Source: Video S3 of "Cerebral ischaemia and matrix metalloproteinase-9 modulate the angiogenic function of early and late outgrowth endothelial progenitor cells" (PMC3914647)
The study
The authors culture endothelial progenitor cells from spleens of wild-type mice and mice lacking matrix metalloproteinase-9 (MMP-9), taken after permanent middle cerebral artery occlusion or sham surgery. They test how cerebral ischaemia and MMP-9 bear on the behaviour of these cells in an in vitro vessel formation (Matrigel) assay.

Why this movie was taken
It is one of four matching time-lapses (wild-type or MMP-9 knockout, each control or ischaemic). This one is captioned MMP-9 knockout control: late outgrowth endothelial cells from sham-operated knockout mice, seeded on Matrigel. Single grey-level panel that looks like transmitted light; no fluorescent marker is described. Captioned as 100x and 24 h. The methods say imaging began 1 h after seeding, with an image every 30 min up to 24 h; the file has 54 frames, more than this predicts, so exact frame times are unsure. No clock is printed. Scale bar 0.1 mm.

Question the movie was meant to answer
How do control cells lacking MMP-9 move, change shape and contact one another on Matrigel, and what arrangement, if any, do they take up over time?

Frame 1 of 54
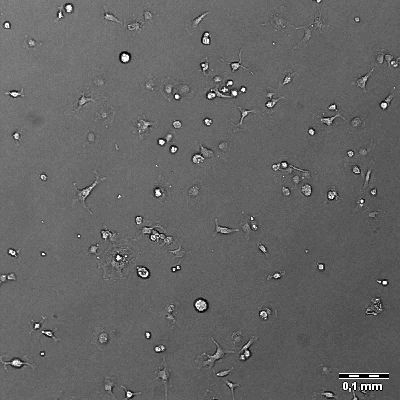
The system is a sparse population of late outgrowth endothelial cells, derived from spleens of sham-operated MMP-9 knockout mice, settling on Matrigel, a soft gel rich in laminin and collagen IV. Endothelial cells usually bind such a matrix through integrins, extend actin-driven protrusions, pull on the gel through actomyosin, and follow the resulting tension and chemical cues toward neighbours, joining into cords within hours. MMP-9 is a secreted gelatinase that cleaves basement-membrane components and can free matrix-bound growth factors, so its absence tests whether these cells can still migrate, elongate and connect; other proteases may compensate.

At this early point, probably about an hour after seeding, adhesion is well under way but uneven. Many cells remain round and refractile, either not yet spread or possibly dying, while others have flattened into thin, pale discs, one unusually broad with a ruffled-looking margin. A third group has already become spindle-shaped or stellate, sending out processes tens of micrometres long, so initial attachment and protrusion do not require MMP-9. Most cells sit alone or in small clumps, which may simply reflect how they were seeded. A few processes reach neighbours, but no cords or enclosed meshes exist yet. The mixed shapes may also reflect a heterogeneous spleen-derived culture.

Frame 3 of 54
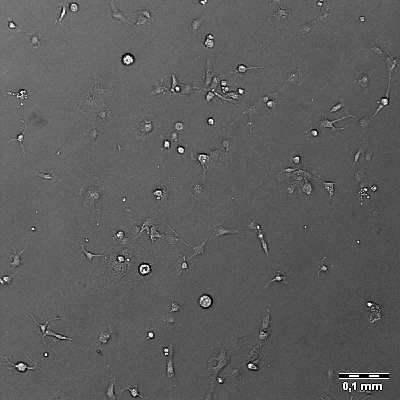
The knockout cells have moved from attachment into active shape change, and some are beginning to link up. Several formerly round cells have put out processes and become spindle-shaped or stellate, so at least those were late spreaders rather than dying. Traffic also runs the other way: one large stellate cell has withdrawn its arms and flattened into a pale disc, suggesting that polarity is still unstable as protrusion and contraction compete.

Below the centre, a cell crawled tens of micrometres while elongating and now bridges a small clump and a neighbouring spindle cell, giving a loose chain. Near one edge, two cells are joined by a long, taut-looking process. These contacts could be guided by matrix tension or secreted cues, or be chance encounters by probing cells. Either way, early migration and contact do not require MMP-9.

Two cells have broken into refractile granules, probably apoptotic blebbing, while the largest round cells remain unspread. No closed mesh exists.

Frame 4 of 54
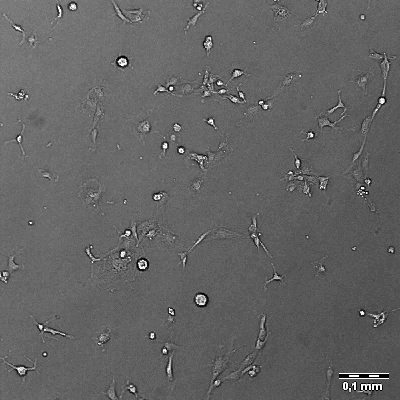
The knockout cells are now lining up end to end, so chance contacts are becoming short cellular strings. In the chain below the centre, the spindle cell has narrowed and stretched between a smaller neighbour and a flattened cell, probably because actomyosin tension is pulling along its long axis. Nearby, the end of a small pair has extended a straight process toward a stellate cell that now sends an arm back, with a small gap left. Such facing growth suggests guidance through gel strain or secreted cues, though chance probing could look the same.

Near one edge, the two-cell strand has grown into a longer file as neighbours elongated along its line. At least two more round cells have spread, one reaching into the adjacent cluster. Shape remains reversible: a stellate cell near the upper cluster has flattened and lost its arms. The two cells that broke into granules stay fragmented, which still fits apoptosis, and a separate pale cell now stretches up toward one of them. No mesh has closed.

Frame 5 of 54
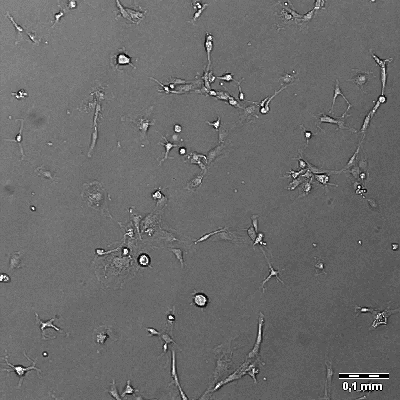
The knockout cells are now consolidating strings and clumps into the first branched, cord-like structures. The upper cluster has reorganised: a compact granular cell above it has elongated and joined it, while members along its lower side have lined up end to end toward a flattened cell. Beyond that, a formerly rounded doublet has stretched a long process to another flat cell, giving a loose chain nearly 0.3 mm long. Tension along cell contacts and gel fibres probably drives this alignment. Near one edge, the file's lower cell now reaches the neighbouring clump, so separate groups are joining without MMP-9.

Links remain negotiable. In the chain below the centre, the spindle cell has lost its small neighbour. Across the earlier gap, the pair has pulled back while the stellate cell's arm lengthened to it, supporting guided contact without excluding chance.

One of the largest round cells has become angular with processes, so it was a late spreader. Cells in the upper cluster nearly surround one small gap, but no clear mesh has closed.

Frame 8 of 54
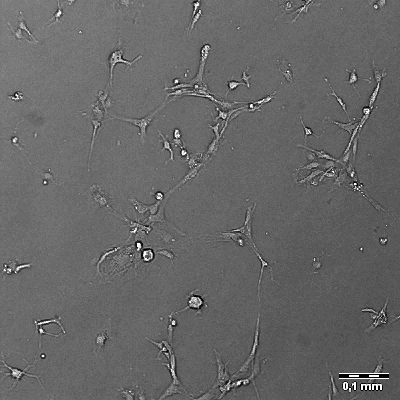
The knockout cells are now joining their separate clusters into long branched cords, the start of a network. The upper cluster has linked through end-to-end elongated cells to the left-central clump, while a formerly flat cell between the upper cluster and a left-hand spindle group has regrown arms to both. The former large round cell above that group also sends a long process down to it. Below, the stellate cell joins the central Y-shaped group to the lower cord through a thin bridge, probably under actomyosin tension.

Bridge-building comes with pruning: a small pair has separated from the upper cluster, and the cord's right-hand tip has let go of a flat cell. In the clump near the right edge, cells have elongated and converged fan-like on the file's base, consistent with traction, although adhesion or secreted cues could contribute.

Another large round cell has put out processes. A broad upper loop is nearly outlined but remains open. Long-range connection therefore does not require MMP-9; its efficiency needs the wild-type comparison.

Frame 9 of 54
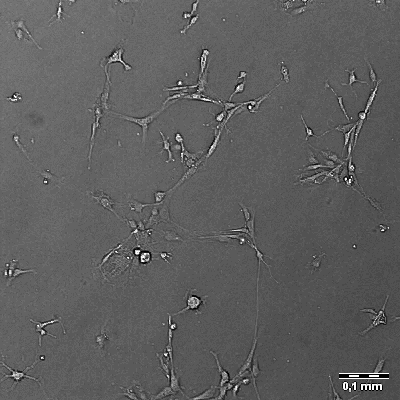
The knockout cells are now extending and tightening links between groups. From the central Y-shaped group, one cell has stretched into a long process toward the left-central clump, where it meets or nearly meets a fine process from that side. If they have joined, cells now form an almost continuous path from the upper cluster to the lower cord. Meanwhile, the bridge to that cord has thinned into a long, straight thread as the cell bodies at both ends drew apart, consistent with tension from opposing actomyosin pull.

Pruned links can return: the upper cord's tip has reached the flat cell again, and the detached pair has realigned with a process pointing back to the cord. Near the right-hand file, a lone cell and a file member have met through a redirected arm, which favours guided contact over chance without proving it.

Retraction continues too, as a spindle in the fan shortens and flattens. A round cell beside the left-central cord has spread into it. The broad upper loop remains open.

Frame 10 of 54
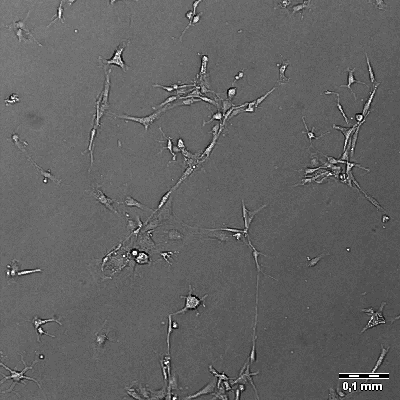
The knockout cells are now straightening their main cord while weaker side links give way. At the lower end of the cord from the upper cluster, the compact cell at its bend has stretched into a spindle along the cord axis. The path now runs almost straight through the left-central clump to the spindle below, probably because actomyosin tension rewards alignment with the load. The fan beside the right-hand file has also drawn in toward its base, and one cell now projects across to the far side, suggesting that traction is compacting the clump.

The redirected arm that met the lone cell near the file has withdrawn, and the upper cord's right tip has pulled short of the flat cell again, so those contacts had not matured into stable junctions. The detached cell beside that cord has rounded up. The thread to the lower cord persists, its lower cell narrowed into a spindle, while a flank of the Y-shaped group shortens. At far left, two separate cells now appear joined by a fine process. The broad loop remains open.

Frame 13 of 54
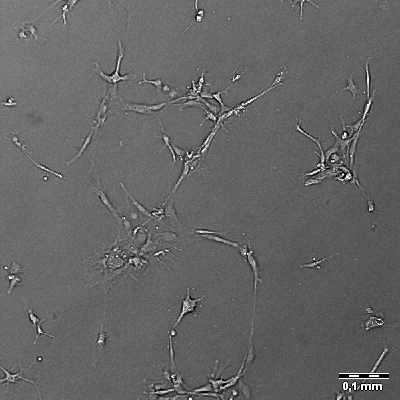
The knockout cells are now closing a first small mesh. The small cell inside the broad upper loop has stretched a fine process to the arch above while its lower end lies against the cord's side branch, so cells nearly or fully enclose a gap. The link has thinned by the end, and junction maturity is unknown.

Elsewhere cells are being recruited into cords. The flat cell at the upper cord's right tip has joined and stayed, and the rounded cell beside that cord has respread as part of it, so its rounding was reversible. Near the right-hand file, a lone stellate cell has elongated into the compacting clump. The Y-shaped group has lost its upward arm and straightened into an arc continuous with the thread, consistent with tension favouring load-bearing links.

At the foot of the main cord, a cell briefly rounded, then became jagged; division or contraction could explain this. The arch's left tip met the left-hand group but has drawn back.

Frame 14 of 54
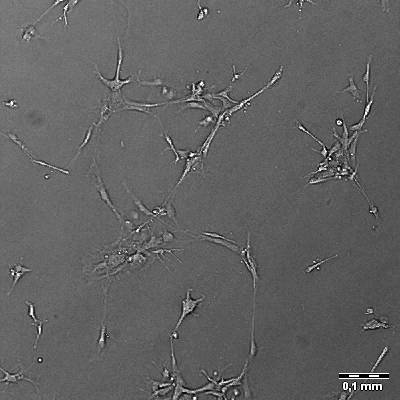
The knockout cells are now closing their larger circuits. The arch's left end has reached the left-hand group again and fused visually with it. The long spindle above the left-central clump points its faint upper process toward the same group, so the broad loop is nearly outlined by cells, with its left side still too thin to call closed. The small mesh found earlier persists, suggesting that its fine link is holding.

The left-central clump is also becoming a hub. Fine processes now bridge between the foot of the main cord and the arc, and a lone cell below has stretched a long, straight process up to the clump's edge. That aim favours guidance by gel strain or secreted cues, though neither is measured here.

In the right-hand clump, rounded, ring-like profiles have given way to spindles packed roughly in parallel, probably through traction and cell–cell adhesion, while a round cell now sits outside, displaced or extruded. The clump remains isolated from the main network.

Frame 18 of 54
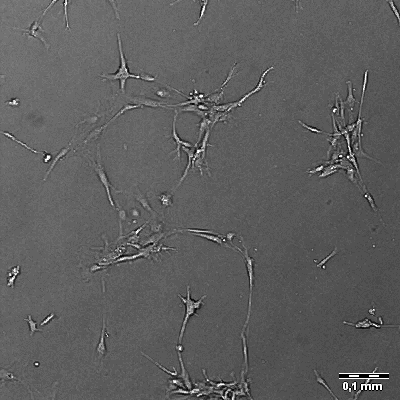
The knockout cells are now reinforcing some links while the main circuit breaks at its base. The granular cell at the foot of the main cord pulls off the left-central clump and rounds up, leaving the cord's tip thin and barely touching it, so the nearly outlined broad loop loses its right side. Adhesion failure under tension or early death of that cell could explain this. With its lower anchor weakened, the cord shortens toward the upper cluster and its once-straight right arm bends, consistent with lost load.

Other links strengthen. The small mesh's fine link has become a cell-lined wall around a clear gap. The far-left strand meets the lower tip of the left-hand group and stays close to it, although its end cell rounds up at the contact. Cells also elongate along the thread to the lower cord, now meeting nearly end to end, and the arch's left-hand cells have aligned into one smooth curve.

In the right-hand clump, cells spread apart again and a long spindle now spans toward the tail cell, so the compaction I described was not a stable endpoint.

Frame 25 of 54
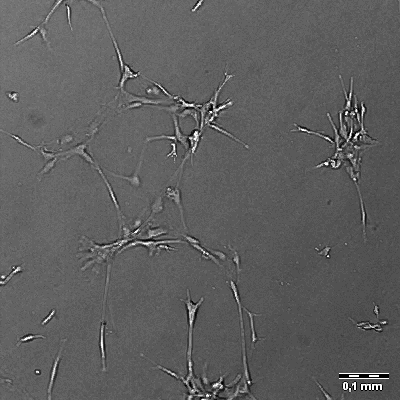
The knockout cells have repaired the broken circuit and enclosed the broad loop as a polygonal mesh. The granular cell at the main cord's foot regains the cord tip first, then sends a process down to the arc. That recovery argues against the early death I suggested and favours a temporary loss of adhesion. On the other side, the long spindle anchors in the left-central clump and meets the arch at a three-way node, where tension from several cells probably balances.

A pale cell from near the clump moves into the loop and extends arms to the left wall and toward a new process from the small mesh, starting to subdivide the space. The small mesh itself has narrowed from roughly 50 × 60 µm to 35 × 40 µm.

Below the hub, a cell of the lower cluster stretches a thin process that faintly reaches the lone cell under the hub's descending strand, then draws back, so a second circuit is tried but not kept.

Above, the stellate cell is pulled into line between cells beyond the arch and the upper cluster, whose unanchored right arm shortens into spikes. The thread to the lower cord now looks very thin or broken at its top. The right-hand clump stays isolated, so MMP-9 loss permits meshes but not one continuous network so far.

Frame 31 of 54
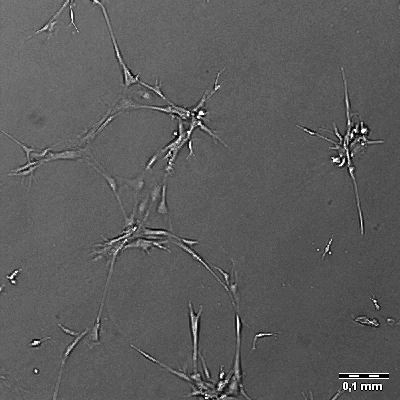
The knockout cells are now thickening the load-bearing strands and collapsing the finer partitions. Along the arch, cells slide into parallel register until they form one smooth multicellular band into the left-hand group. The small mesh goes the other way: its walls zip together into a thick bundle, probably as cell–cell adhesion and contraction eliminate a weakly supported gap.

The subdivision of the broad loop was brief. The pale cell met the process from the small mesh, but the bridge thinned, broke and was drawn back. The main cord's foot also separates, with granular material riding up toward the bundle while a pale body stays below, so the loop's right side is tenuous again.

The link to the lower cord, which I called thin or broken, is now a smooth cell-lined arc. At lower left, a spindle has reached the hub's descending strand. The right-hand clump condenses along one long axis, with refractile rounded cells at its core, still isolated.

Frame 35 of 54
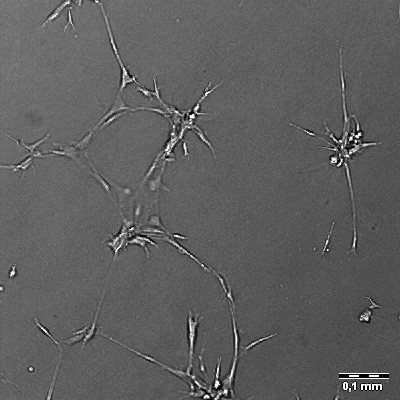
The knockout cells are now closing a second, larger mesh below the hub. A cell from the lower cluster extends its long process to the foot of the hub's descending strand. The contact persists and straightens, so it is probably bearing tension, and cells now outline a loop through the hub, arc and lower cluster.

Stragglers are joining too: the small refractile cell at lower left elongates into the nearby spindle's end, and the lone bent cell beside the arc straightens and touches it. Above, the stellate cell drops a process onto the arch, making a three-way node and outlining a small triangular gap.

The broad loop's right side is being rebuilt as the bundle's lower cell stretches toward the hub, while one pale cell shifts down into the hub and another lies near the bundle. The hub's left spikes shorten, consistent with contraction.

The right-hand clump lengthens its lower process but remains isolated, so integration without MMP-9 is spreading but still incomplete.

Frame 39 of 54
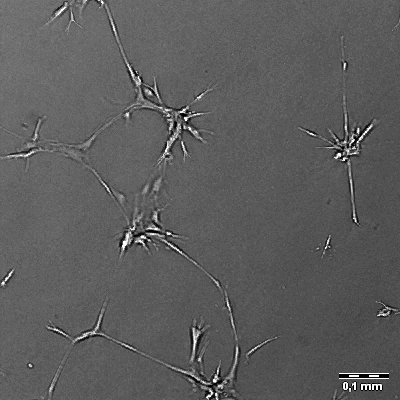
The knockout network is now losing its second mesh, as tension seems to outpace adhesion. The hub's descending strand thins, parts from the hub and recoils to a short arm on its foot cell, while the hub draws slightly away. The long process from the lower cluster to that foot holds, so the contact that closed the mesh proves more durable than the older strand above it. Cells around the foot settle into a smooth multi-armed lower-left node. On the opposite side of the mesh, the arc briefly fades to a faint filament over about 40 µm, then fills in again. The lone cell beside the arc has also come away.

Above, the stellate cell's foot slides along the arch toward the upper cluster by about 40 µm, nearly zipping the triangular gap shut. The broad loop's left wall tightens into a straight line to the hub. Its right side weakens: the bundle's lower cell shortens, leaving only pale, elongated cells with fine processes across the gap.

The right-hand clump, still isolated, pulls in its lower process by some 55 µm while a compact swelling, perhaps a cell body, travels outward along the upper one. Links still form without MMP-9, but few last; only the wild-type comparison can show whether that reflects its absence.

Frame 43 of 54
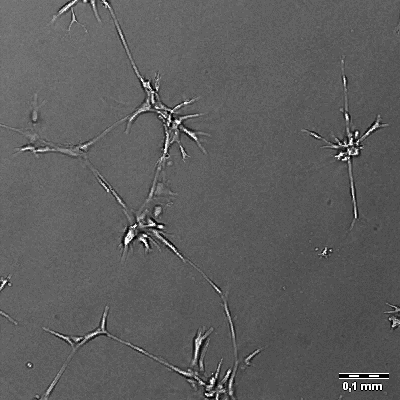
The knockout cells are now rebuilding the broad loop's weak right side. The pale cells I described as a failing remnant were the repair material: one elongates between the hub and the bundle, aligns with the bundle's lower cell, and by the end forms a narrow, nearly continuous strand. Two pale bodies remain beside it rather than within it. On the left wall, a bulging pale cell first lies alongside the strand and then flattens into it. Both changes fit recruitment along lines of tension, though adhesive or secreted guidance could contribute.

At the upper cluster, the triangular gap zips shut, while an arch cell sends a new curved process about 40 µm into the loop. The left-hand group withdraws its lower arm from beyond the edge.

Peripheral cells are retracting. The lone cell beside the arc shortens, the clump's upper process loses about 40 µm, and a small isolated cell below it collapses into granules, possibly dying. Maintenance and repair therefore continue without MMP-9, but mainly within the established mesh.

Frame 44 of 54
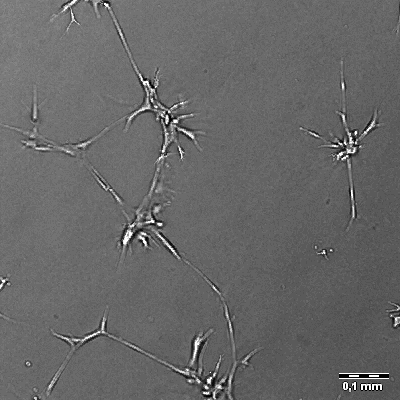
The knockout cells are now shifting support around the broad loop: its rebuilt right side strengthens as its left wall thins. The newly recruited strand between bundle and hub broadens at its base and merges with the hub, so the repair has held over this interval. On the left wall, the cell bodies stay mid-strand while both ends narrow to faint processes, which could mean weakening adhesion or load passing to the new strand; no clean break is visible.

At the three-way node, the left-hand band loosens into two strands, one continuous with the arch and the other ending near the wall's faint top. Its parallel packing was therefore not permanent. Just above, a pale cell elongates into a spindle and appears to touch the group through a fine process, probably another recruit.

The right-hand clump is nearly unchanged and still isolated. Without MMP-9, the mesh persists by continual remodelling.

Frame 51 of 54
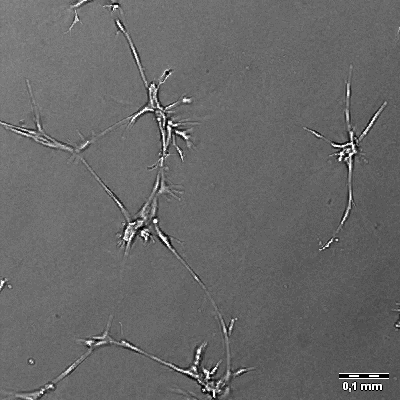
The knockout cells are now restoring the broad loop's left wall, so the thinning I noted was reversible. Its cell bodies stretch into one straight, continuous strand from hub to three-way node, and the loosened band draws back into close parallel strands. The pale spindle above plants its foot in that band, supporting recruitment. Strain shifts rather than disappears: the arch thins beside the node, and the rebuilt right side keeps a narrow neck, although cells at its base merge further with the hub.

Outside the loop, the cord above the upper cluster thins at its far end and nearly or fully detaches, probably because adhesion yields to tension. The lower-left node withdraws a side arm; the strand running from it toward the edge briefly parts, then rejoins. The node and the hub still point short arms at each other across the gap left by the lost strand, but no link re-forms.

The right-hand clump lengthens its lower process by roughly 70 µm to the granular remains of the collapsed cell. Gel strain or released cues could guide this, but chance remains possible. The clump is still separate from the main network, so probing continues without MMP-9 but has not joined them.

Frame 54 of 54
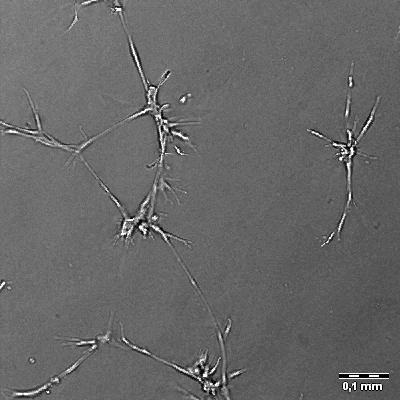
The knockout cells are now repairing the broad loop and shedding links around it. A cell at the upper cluster swings its short foot into line with the thinned arch, which becomes one smooth strand to the three-way node, probably as tension aligns the cell with the load. The loop's other walls hold. The cord above the cluster also regains its far contact, so the detachment I noted was reversible.

At the lower-left node, the cord to the lower cluster, in place since the second mesh formed, finally parts and its end cell turns aside, while the node extends processes the opposite way; adhesion failure or repolarisation could explain this. The upper cluster's side arm leaves behind a refractile tip, possibly a cell or fragment. The isolated clump's lower process forks without reaching another group.

By the end, cells lacking MMP-9 have migrated, elongated and maintained one clear polygonal mesh with branched cords, but not a continuous network. Whether that is impaired needs the wild-type comparison.

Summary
Late outgrowth endothelial cells lacking MMP-9 attach, polarise and link into cords, probably using integrin adhesion and actomyosin pull on the Matrigel. Times are approximate, because the frame interval is uncertain. At about 1 h (frame 1), most cells are single: round, flat or already spindle-shaped. By about 4–4.5 h (frame 8), they have crawled and elongated into branched cords. A small mesh nearly or fully closes by about 6–7 h (frame 13), and the broad loop by about 11–13 h (frame 25), after its base breaks and is repaired. By about 14–16 h (frame 31), strands thicken, the small mesh zips shut and clumps condense. A second mesh below the hub is closed by about 16–18 h (frame 35) but is lost by about 17.5–20 h (frame 39), when the strand from the hub parts. Pale cells then rebuild the broad loop's right side. By the end, nominally 24 h (frame 54), one polygonal mesh of about 0.015 mm² with attached cords remains, beside separate groups. The order fits contraction competing with adhesion, though neither was measured.

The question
The movie answers its descriptive question clearly for this field. Knockout control cells spread and elongate (frames 1–5), meet end to end and form branched cords (frame 8), and enclose meshes (frames 13, 25, 35). Contacts repeatedly break and re-form (frames 18, 39, 43–54). The final arrangement is one clear mesh with multicellular nodes and cords, plus a star-shaped clump that stays isolated (frame 54). MMP-9 is therefore not strictly required for migration, contact or mesh formation.

The effect of its loss is answered only partly. In the matching wild-type control movie, nearly all cells are still round at frame 1 and cords are clear by frame 13, so these knockout cells do not link later on the same frame count. The wild-type field then becomes a connected network spanning the view (frames 25–54), which the knockout field never does. Small meshes shrink in the wild-type field too, so mesh collapse alone is not a knockout trait. One field each, with cells at different stages at the start, cannot show whether the weaker connection is a defect. The movie shows no lumens and does not test the effect of ischaemia.

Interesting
1. Compaction may isolate groups. The gap between the right-hand clump and the upper cluster's nearest cells roughly doubles, from about 0.1 mm (frame 8) to 0.2 mm (frame 54), as both contract. Inward traction may outpace bridging. I am confident of the gap, less so of the cause. Low-dose blebbistatin, bead-tracked gel strain and varied seeding density could test this.

2. Repair may use a distinct cell state. Pale, low-contrast cells rebuild the loop's right side (frames 39–54). They could be flatter, motile cells, or ordinary cells lying at another depth. I am fairly sure of their recruitment, unsure of their identity. Mosaic labelling with confocal z-stacks, followed by laser-cutting a strand, would show who responds.

3. Anchorage may not be the only thing that keeps a protrusion long. The upper cluster has short spikes on its open side and long strands on its linked sides (frames 39 and 54), as if contact stabilised them. Yet the isolated clump holds processes about 0.13–0.2 mm long whose tips touch no other group (frames 31–54). Whole cells elongating outward from a packed core, or strain lines in the gel, could support these. Confidence is low to moderate. Cutting a strand should make its stump shorten if contact matters; live actin and VE-cadherin reporters would help.

